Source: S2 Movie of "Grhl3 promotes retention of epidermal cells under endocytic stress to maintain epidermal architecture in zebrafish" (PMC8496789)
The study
The authors look at how the embryonic zebrafish epidermis keeps its architecture when membrane traffic is disturbed. They reduce the motor protein Myosin Vb (myoVb), the transcription factor Grhl3, or both, with injected morpholinos, and follow the periderm, the outer of the two epidermal layers.

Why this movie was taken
It shows the double knockdown (grhl3;myoVb morphant), to be compared with similar movies of embryos lacking only one of the two. The dorsal head periderm of a living embryo is filmed between 36 and 38 h post fertilization. The signal, shown in grey, appears to be lynEGFP from the cldnB:lynEGFP line (the caption for this movie does not name it), which marks cell borders and some internal membrane compartments. Single panel, cropped in time and frame; each frame is a maximum intensity projection, 97 s apart, 23 frames, clock 00:00 to 35:34 (min:s). Scale bar 25 µm. Red arrows were added by the authors.

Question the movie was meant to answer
How do peridermal cells and their neighbours behave over time, in shape and in position within the layer, when both genes are knocked down?

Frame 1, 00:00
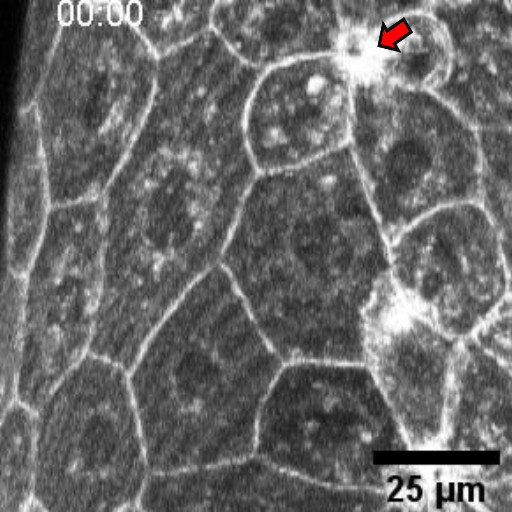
The periderm is a one-cell-thick sheet of flat cells sealed by tight and adherens junctions, lying over the basal epidermis and forming the embryo's outer barrier. Its cells must keep endocytosis balanced by recycling and export. In other work, Myosin Vb carries recycling vesicles along actin to the surface, and its loss leaves peridermal cells loaded with membrane compartments and smaller; Grhl3 controls genes for epithelial junctions and barrier. With both reduced, the movie asks whether stressed cells keep their shape and their place in the sheet.

At this moment the sheet is still continuous, but its cells are unequal. Many are broad polygons about 30 µm across with straight shared borders, flat and well anchored. Others are smaller with outward-bowed borders, such as the roughly 20 µm cell below the authors' arrow, whose large lynEGFP-positive bodies fit the expected trafficking defect. At the arrow, membrane is concentrated into an intense focus beside a small, round-outlined cell, and a second focus sits among small cells further along. These are probably cells contracting, rounding or already leaving the layer, though a projection also brightens folded or stacked membrane, and one frame cannot separate extrusion from a dying cell or a stable cluster.

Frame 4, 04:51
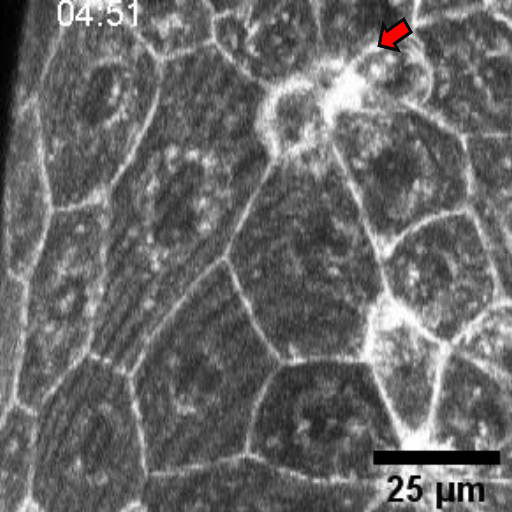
The vesicle-laden cell beside the authors' arrow is now constricting, while its neighbours remain attached and close in around it. It holds its size for the first minute and a half, begins to narrow by 03:14, and by 04:51 has gone from roughly 20 to 15 µm across, losing about half its projected area. Its border thickens and blurs, and its large lynEGFP-positive bodies can no longer be made out, as expected if the same membrane is being crowded into a smaller, rounding cell. Such speed suggests active contraction, probably by cortical actomyosin, rather than gradual growth differences. The corners it shares with the large cell below are drawn inward, and no gap opens, so the barrier appears to be kept.

This favours early extrusion, though a projection cannot show whether the cell is rising or sinking, or whether it is dying. The second focus has dimmed and spread while its wedge-shaped cell persists, which weakens my guess that a cell was leaving there.

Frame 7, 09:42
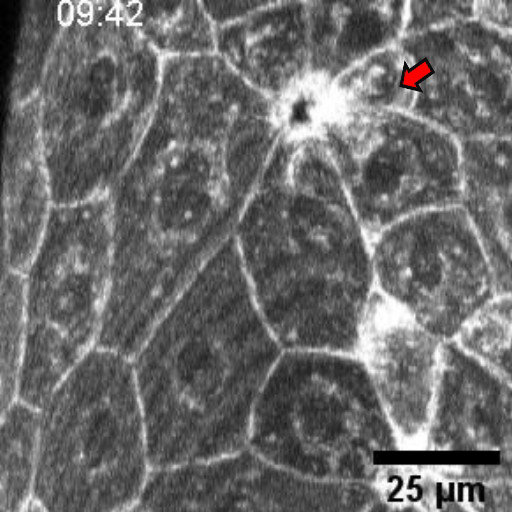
The vesicle-laden cell keeps constricting at a steady pace, and the pull now reaches well into its neighbours. Its clear interior shrinks in every frame, from about 8 to 3.5 µm across, inside a lynEGFP collar that becomes brighter and more complete. This resembles a contractile ring closing, probably actomyosin, as in epithelial extrusion elsewhere, with membrane gathering faster than it is removed.

Neighbouring borders converge on the collar like spokes. The large cell below narrows as a corner shifts about 5 µm toward it, and fine striations running to the focus by 06:28 suggest membrane wrinkling under tension. A process projecting into that cell becomes an arc by 09:42, either a fold or an overlapping cell edge. The small round cell, now marked by the arrow, is drawn toward the same focus.

The darkened centre could be a remaining cell surface or a small breach; the projection cannot distinguish them. The wedge-shaped cell's focus has brightened again, so my earlier doubt that it might leave was premature.

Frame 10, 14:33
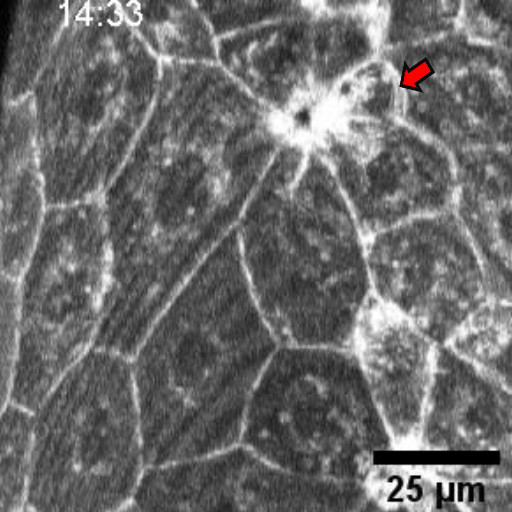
The constriction has slowed sharply: the cell's dark centre goes only from about 3.5 to 3 µm, after more than halving in the previous interval. The large cell's corner has also almost stopped moving. Contraction is probably now balanced by resistance from the stretched neighbours and the crowded membrane, so the cell remains as a small plug, with no widening gap around it.

Remodelling shifts to the adjoining arrowed cell. Its outer corner moves roughly 4 µm toward the focus, its outline sharpens, and its lynEGFP-rich interior now contains round clear bodies, perhaps swollen endosomes or vacuoles. It may be entering the same constriction, or simply being dragged in. The doubled line along its far edge suggests overlapping or folded membrane.

The arc in the large cell has straightened into a short spur ending inside it, which favours a fold pulled taut.

The wedge-shaped cell's focus has dispersed again without loss of area, so fluctuating membrane accumulation fits better than extrusion there.

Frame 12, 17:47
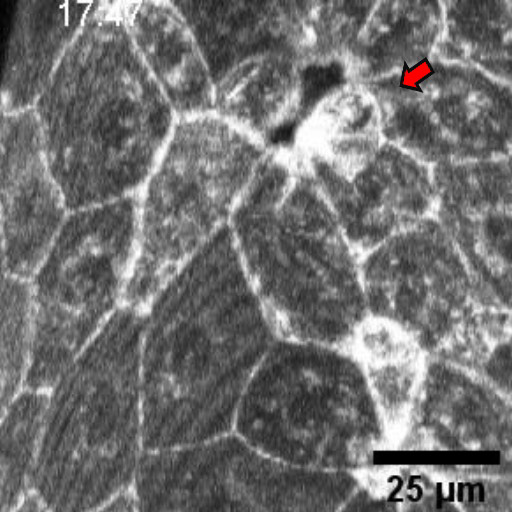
The sheet starts to contract as a whole, and openings or deep pits form around the constricted cell. Its dark centre widens as the lynEGFP collar opens on one side. Between the arrowed cell and the neighbour above, a darkened area at 16:10 becomes a sharp-edged dark patch up to 9 µm wide by 17:47. Both patches are somewhat darker than any cell interior, yet still several times brighter than the background outside the embryo. They may be small breaches blurred by their bright rims, or pits where cell surfaces have dropped or folded. My reading of a stable plug no longer holds, and an intact barrier is doubtful. Contraction may be outstripping adhesion, which I guess is weakened by Grhl3 loss.

The broad cell beside the focus shrinks by half in projection, from about 1,250 to 600 µm², with most of the loss after 16:10. Both ends move inward, its borders thicken, and lynEGFP over its interior rises by about a third, as expected if the same membrane is packed into a smaller, taller cell. That suggests its own contraction or elastic recoil rather than a simple pull toward the focus. More distant borders also shift inward.

The arrowed cell shifts away from the arrow toward the focus, rounder and brighter, consistent with detaching. The wedge-shaped cell now narrows around a large clear body, so it may be contracting after all.

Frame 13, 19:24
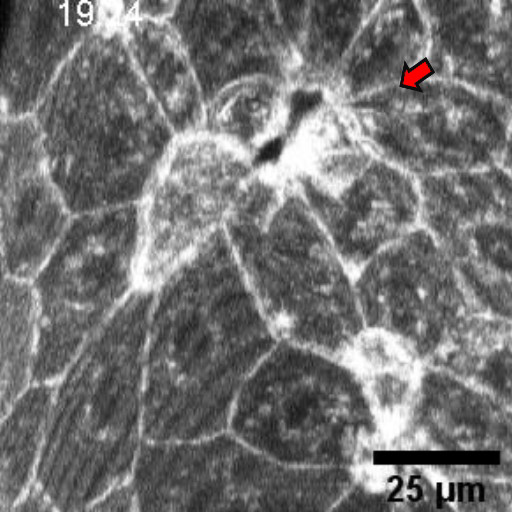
The neighbours are converging on the failed region, so the sheet is collapsing inward rather than tearing wider. The upper dark hole narrows from about 9 to 7 µm as cells above it and beyond the arrow shift several micrometres inward; the lower one persists. This weakens my picture of spreading failure, but the barrier is not visibly restored.

The arrowed cell crumples into a compact, lynEGFP-rich mass while the adjoining cell's edge advances over or around it with fine radiating folds, suggesting continued extrusion or collapse. The cell across the holes rounds up, brightest along its side facing them.

The broad cell keeps contracting: its far tip retracts about 5 µm, drawing neighbouring borders after it, and its outline thickens and bows outward. Continued rounding favours active cortical contraction over passive recoil alone. Part of its border with the large cell blurs, through tilting, overlap or junction loss.

The wedge-shaped cell also shortens, from roughly 25 to 20 µm, supporting a second contraction site.

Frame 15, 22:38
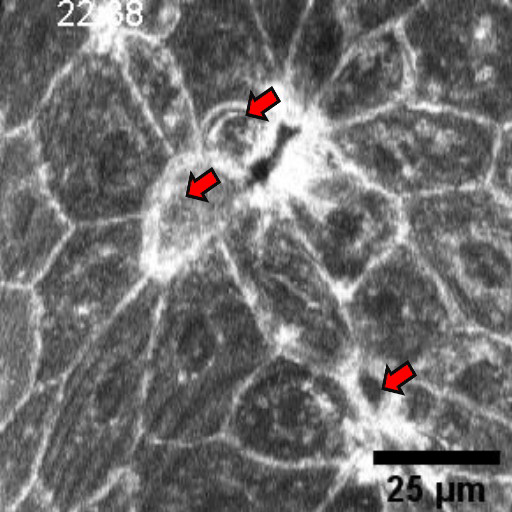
The sheet keeps collapsing inward around the failed region, where the two dark holes now form one curved slit between the round cell and the crumpled lynEGFP-rich mass. Its span shortens from about 19 to 13 µm as the upper end narrows, so the neighbours are drawing in faster than the edges part. Borders above and beside it now radiate from bright, crowded membrane. Whether this slit is an unsealed breach or a deep fold remains open.

The broad cell, now arrowed, shortens again, from roughly 31 to 24 µm, keeping a thick, bright margin. Three intervals of shrinkage make simple elastic recoil unlikely and favour sustained cortical contraction. The arrowed round cell changes little.

The wedge-shaped cell collapses: its bright clear body fades by 21:01 and is gone by 22:38, leaving a dark patch about 5 µm wide beside a membrane focus where borders meet. Constriction, or departure from the imaged planes, now fits better than the fluctuating membrane I proposed earlier; death or rupture is also possible.

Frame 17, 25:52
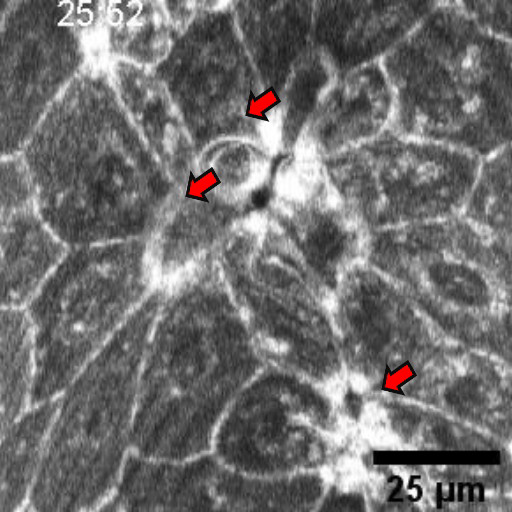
The neighbours are still closing in on the failed region, and more of them are now contracting. The slit pinches into two openings by 24:15; the upper one then thins to a curved line while the lower persists as a spot about 3.5 µm wide. This weakens my description of progressive tearing, although narrowing does not prove the barrier is resealed. The crumpled lynEGFP-rich cell compacts into a rounded body, fitting detachment or collapse.

The tapering cell above the slit pulls in its far end by roughly 4 µm after 24:15, even after allowing for drift of the sheet, and its margin rounds and thickens. The cell beside the compact mass narrows by about a third. Tension, or lost anchorage, is probably spreading this shape change to neighbours.

The broad cell shortens to about 21 µm, but its upper margin dims and blurs, perhaps because it tilts or slips beneath the round cell.

At the second site, the dark patch shrinks from about 5 to 3 µm inside a growing membrane focus, which supports constriction there too.

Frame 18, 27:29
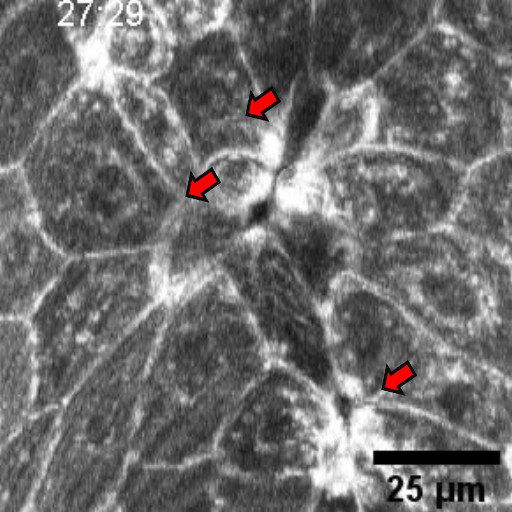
The cells between the two contracting sites are now losing lynEGFP signal as well as being deformed, so failure may be starting there. The large cell bridging the sites narrows from about 18 to 14 µm; its bright internal fold disappears and fine striations run along its length, as expected if its membrane is drawn taut. Its signal and that of the adjoining cell, below the compact mass, each drop by about 30% in this single interval, while distant cells hold theirs, so bleaching is not the reason. Thinning under tension, tilting out of the imaged planes, or early membrane loss could each do this. At the second site, new folds radiate from the lynEGFP-rich focus into a neighbour, which fits traction there too.

Above the slit, the tapering cell shortens by another 4 µm or so beyond sheet drift, but its end flattens, its thickened margin thins, and it becomes a narrow dark wedge. That weakens my idea that it was contracting by itself; it may be dragged or squeezed under its neighbours, or failing. The small cell beside it is compressed from roughly 14 to 10 µm, while the large cell next to that reaches toward the compact mass behind a smooth, bowed border.

The upper slit is nearly closed, but the lower opening stays about 4 µm wide, so any resealing is incomplete. The broad cell's bright margin also dims, perhaps as it tilts or relaxes.

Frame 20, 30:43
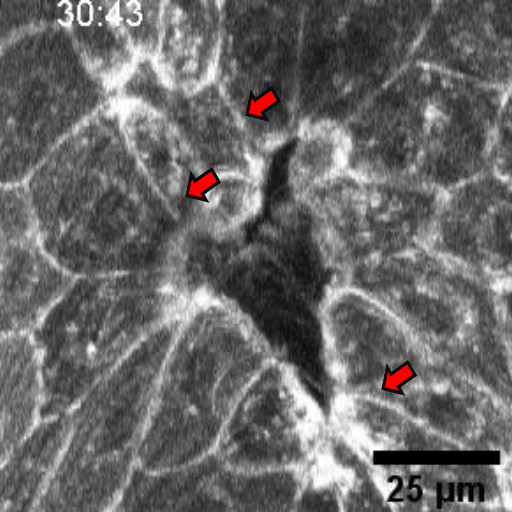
The sheet now gives way between the two sites, with several cells going at about the same time. Between 29:06 and 30:43 the compact lynEGFP-rich mass, until then a bright plug, disappears, so that cell has probably been shed or has burst, though sinking below the imaged planes is possible. The slit reopens into a continuous dark cleft, reversing my reading that it was nearly closed. The tapering cell shrinks to a dark strip in line with the cleft's upper arm, so it is probably being lost too.

The bridging cell and the adjoining cell fade in parallel to a little over half their signal at 27:29, far more than distant cells do. The bridging cell's striations weaken by 29:06, then its bright tip and the border between the two cells vanish. What remains is a single dark wedge roughly 35 to 40 µm long reaching the second focus. Faint texture persists there, so this may be collapsed membrane or exposed underlying tissue rather than an empty hole. Rupture or death under opposing pulls is my best guess, with weak junctions likely contributing.

The broad cell, until recently brighter than its neighbours, also dims by about a third, and its outline blurs into the wedge's edge.

Flanking cells show smooth, thickened, bowed edges toward the wedge, and the small cell beside the cleft rounds up, consistent with lost attachment and cortical tension. No resealing is visible.

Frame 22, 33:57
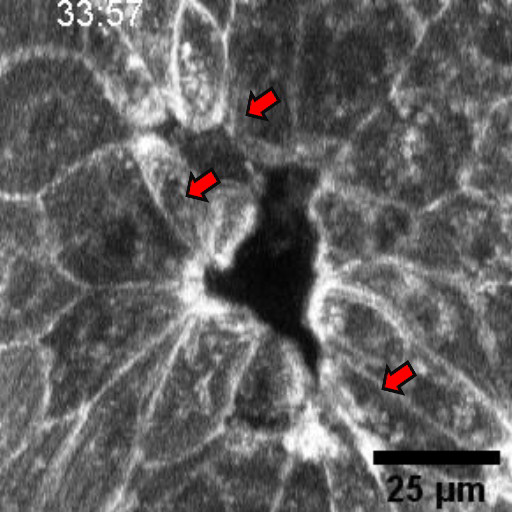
The lost part of the periderm is now cleared away, leaving a true breach in this layer. The faint texture in the wedge recedes by 32:20 and is gone by 33:57, when the signal there matches the background outside the embryo. This favours collapsed remains of the lost cells over exposed lynEGFP-positive tissue, though a deeper, unlabelled layer could still lie beneath.

Two more cells leave. The broad cell, which had contracted and brightened earlier, fades through 32:20, and by 33:57 a dark arm of the breach and a sharpened membrane focus occupy its place, with its neighbours' borders converging on the focus. Contraction to a small area before loss fits extrusion better than simple rupture. The small rounded cell beside the cleft also fades and disappears, so it was probably shed or burst; the upper opening widens there from about 5 to 11 µm.

The surrounding cells meanwhile converge. The paired rounded cells above move inward by roughly 6 to 7 µm and the second focus by about 4 µm, shortening the breach from about 55 to 40 µm. Its area nevertheless stays near 400 µm² after 32:20, so lost cells offset the advance. Membrane is bright and thick along parts of the rim, which could reflect a partial actomyosin purse string, or simply recoil and bunching; no seal forms.

The cell between the two upper arrows loses about half its signal, much as the bridging cell did, so it may be failing next.

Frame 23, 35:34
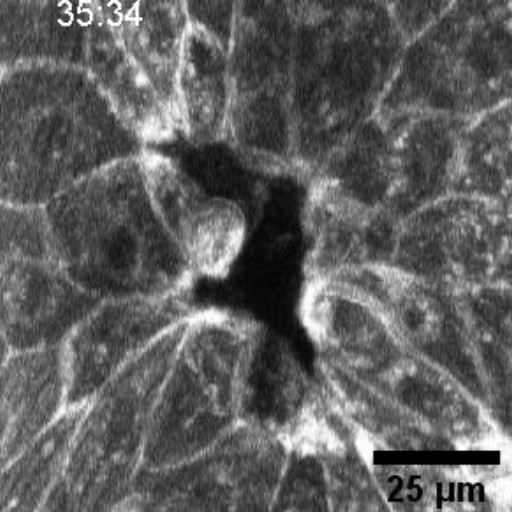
The cell between the positions of the two upper arrows has now failed, so the breach grows by losing another cell even as its rim keeps drawing in. Its interior drops from dim to nearly as dark as the hole, adding an arm about 20 µm long with only a wisp of membrane at the old boundary. This supports my earlier guess and repeats the bridging cell's fading, which suggests shedding or rupture rather than simple junction parting. The round cell beside it compacts into a lynEGFP-rich body about 11 µm wide, probably having lost attachments.

The cell beside the second focus is also failing: part of it darkens by about 40%, and its bright border with the breach is gone. With these areas included, the breach and its dim margins expand from about 400 to nearly 600 µm².

The opposite rim advances 2 to 3 µm, but the corner focus dims and opens into a notch as its borders separate. That weakens my partial purse-string idea; local bunching under tension fits better. The oval cell above loses its thick rounded end.

By the end, contraction, rounding and cell loss have outrun repair. Attributing this to double knockdown requires the single-knockdown movies.

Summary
The periderm is a sealed sheet of flat cells that must balance membrane uptake with recycling and hold its members by junctions. Here, with Myosin Vb and Grhl3 both reduced, a continuous sheet loses cells and opens within 36 minutes. A vesicle-laden cell constricts from about 03:14, drawing neighbouring borders into radial folds, and stalls near 14:33. Dark pits or small gaps appear beside it at 16:10–17:47, as the sheet around it begins to contract. A broad neighbour shrinks from about 1,250 to 300 µm² by 22:38 while its lynEGFP brightens, others shorten and round, and a wedge-shaped cell collapses at a second site. From 27:29 the cell bridging the two sites and an adjoining cell fade together; the compact lynEGFP-rich mass disappears at 30:43, and the broad cell and a small rounded cell are gone by 33:57. The breach then has no more signal than the space outside the embryo. Another cell is lost by 35:34, though the rim still draws inward. Active actomyosin contraction combined with weak adhesion is my best explanation, but neither myosin nor junction proteins are labelled, and imaging stress or fragile tissue could contribute.

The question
The movie shows clearly that peridermal cells do not keep shape or place: the first cell constricts (00:00–14:33), others shorten and round (14:33–27:29), and several disappear from the layer (29:06–35:34). Neighbours stretch, fold and converge, sometimes losing their own shape, and no lasting seal forms. Loss by extrusion is the likeliest reading for cells that contract or round first. A companion double-morphant movie, filmed at the embryo's edge, shows rounded cells bulging outward from the sheet. Rupture, death or sinking cannot be excluded here, because the maximum projection hides depth. In the companion movies, a myoVb morphant forms a growing cluster of rounded, membrane-rich cells over about 2.5 hours without a comparable breach, and a grhl3 morphant and a control keep continuous sheets of polygonal cells for more than 2 hours. This fits rounding coming mainly from Myosin Vb loss and runaway cell loss needing both knockdowns. Each is a single example, so frequency is unknown.

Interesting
1. The bridging cell, its adjoining cell and a later neighbour dim before vanishing, without first forming a compact plug, whereas the broad cell contracts and brightens first. Two routes of loss may therefore coexist: rupture or death, and extrusion. Confidence is moderate. Z-stacks with a cytoplasmic dye, a death reporter and propidium iodide could separate these fates.

2. The bridging cell narrows and develops lengthwise striations between two constricting sites, and loses signal at the same time as its neighbour. Tension from one failing cell may therefore help destroy the next. Confidence is low to moderate, since intrinsic defects could coincide. Laser cutting of borders and recoil measurements, or ablating one cell in single and double morphants, would test propagation.

3. The rim advances, yet the breach holds near 400 µm² from 32:20 to 33:57 and then grows, its bright rim membrane is patchy, and the corner focus opens into a notch by 35:34. Closure may lack a continuous purse string, or simply be outpaced by cell loss. In zebrafish enveloping-layer epithelium, contraction of an actomyosin ring drives extrusion of damaged cells [PMC5665469], but lynEGFP reports only membrane, so confidence is low. Live actin and myosin reporters, with wounding of control and morphant periderm, would test this.

